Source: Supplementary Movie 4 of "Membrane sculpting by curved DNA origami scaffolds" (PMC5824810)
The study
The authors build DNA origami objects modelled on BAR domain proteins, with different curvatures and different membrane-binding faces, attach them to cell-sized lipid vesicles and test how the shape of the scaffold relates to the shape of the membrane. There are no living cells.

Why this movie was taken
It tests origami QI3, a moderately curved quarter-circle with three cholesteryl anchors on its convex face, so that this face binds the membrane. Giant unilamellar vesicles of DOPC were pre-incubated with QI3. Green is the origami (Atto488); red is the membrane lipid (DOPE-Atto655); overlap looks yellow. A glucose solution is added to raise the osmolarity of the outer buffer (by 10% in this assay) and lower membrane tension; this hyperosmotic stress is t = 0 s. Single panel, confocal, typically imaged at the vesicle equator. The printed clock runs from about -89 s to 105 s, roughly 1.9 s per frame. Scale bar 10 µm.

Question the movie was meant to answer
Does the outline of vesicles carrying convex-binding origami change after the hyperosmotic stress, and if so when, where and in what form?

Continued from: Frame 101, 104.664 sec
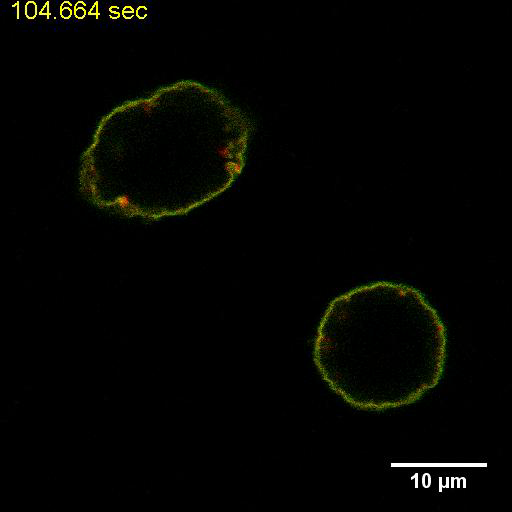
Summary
QI3 arcs insert cholesteryl anchors through their convex face, so the coat should favour inward curvature if membrane area is available. From -89 to -12 s, two origami-coated vesicles, about 17.7 and 15.3 µm across, stay smooth and spherical, apart from a 1–3% narrowing that probably reflects focal drift. The coat alone therefore does not visibly bend these taut membranes. The smaller vesicle already holds a 2 µm internal compartment, bounded by lipid and filled with origami. Glucose draws out water, reducing volume and freeing membrane area.

Recording resumes at 7.8 s with compact lipid-rich bodies at displaced, off-equator membranes, assuming these are the same vesicles. Once refocused at about 41–46 s, their contours show inward cusps between rounded lobes. Most bends form and flatten within one or two scans, but one lower-left fold of the larger vesicle deepens steadily from about 81 to 91 s, then partly reopens. The larger vesicle stays elongated (axis ratio about 1.2–1.4) and corrugated to 105 s, while the smaller settles to a nearly round outline from about 75 s. Bodies lie mainly at or inside the walls, with some outside. No tubules are resolved.

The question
Yes, the outlines change. Smooth circles at -89 s become scalloped contours, seen at 50.4, 69.8 and 104.7 s in the larger vesicle, with inward bends on average somewhat sharper than outward ones. Compact bodies are present by 7.8 s, so their onset lies in the unrecorded gap around t = 0. The start of whole-contour deformation is hidden by off-equator views until about 41 s. Bends occur around both vesicles; the larger vesicle's lower-left and top sites recur. The companion movies serve as controls: under the same kind of shock, vesicles with non-binding or flat-faced origami also shrink and gain lipid-rich bodies but end as smooth circles, and concave-face origami gives outward tubules. Deflation, flow or a bound flat coat is therefore not enough to explain the corrugation, which tracks the convex binding face. The bodies are not specific to it. One movie per origami limits confidence.

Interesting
1. Many bodies show more lipid than origami signal, and so do those under flat-faced origami. Buds may carry sparse origami, or fluorophores may be quenched. The repeated imbalance is fairly certain; its cause is not. Dye-swapping, simultaneous channel detection and an impermeant Atto488 quencher would test composition and whether buds are sealed.

2. The smaller vesicle's section ends near 12.9 µm, down from 14.8 µm just before the shock, about 13%. A uniform 10% shock with ideal volume loss predicts about 3%, yet the companion vesicles also shrink 14–17%, so real deflation is likely, perhaps because the local glucose dose is higher than nominal. The area a smaller sphere no longer needs may be in the buds and folds. Fast z-stacks with a tracer dye in the bath would give volume, area and local dose.

3. The two vesicles diverge: undulations of the smaller halve after about 75 s, whereas those of the larger do not fade. Uncoated vesicles iron out such ripples within tens of seconds by folding the excess area into inward buds (PMC10859933). Different coat density or spare area could decide which course a vesicle takes, and crowded origami could make a lasting hinge at the larger vesicle's lower-left site. The divergence is fairly certain, its cause is not. Three-dimensional tracking, FRAP and varied origami density would help separate these.

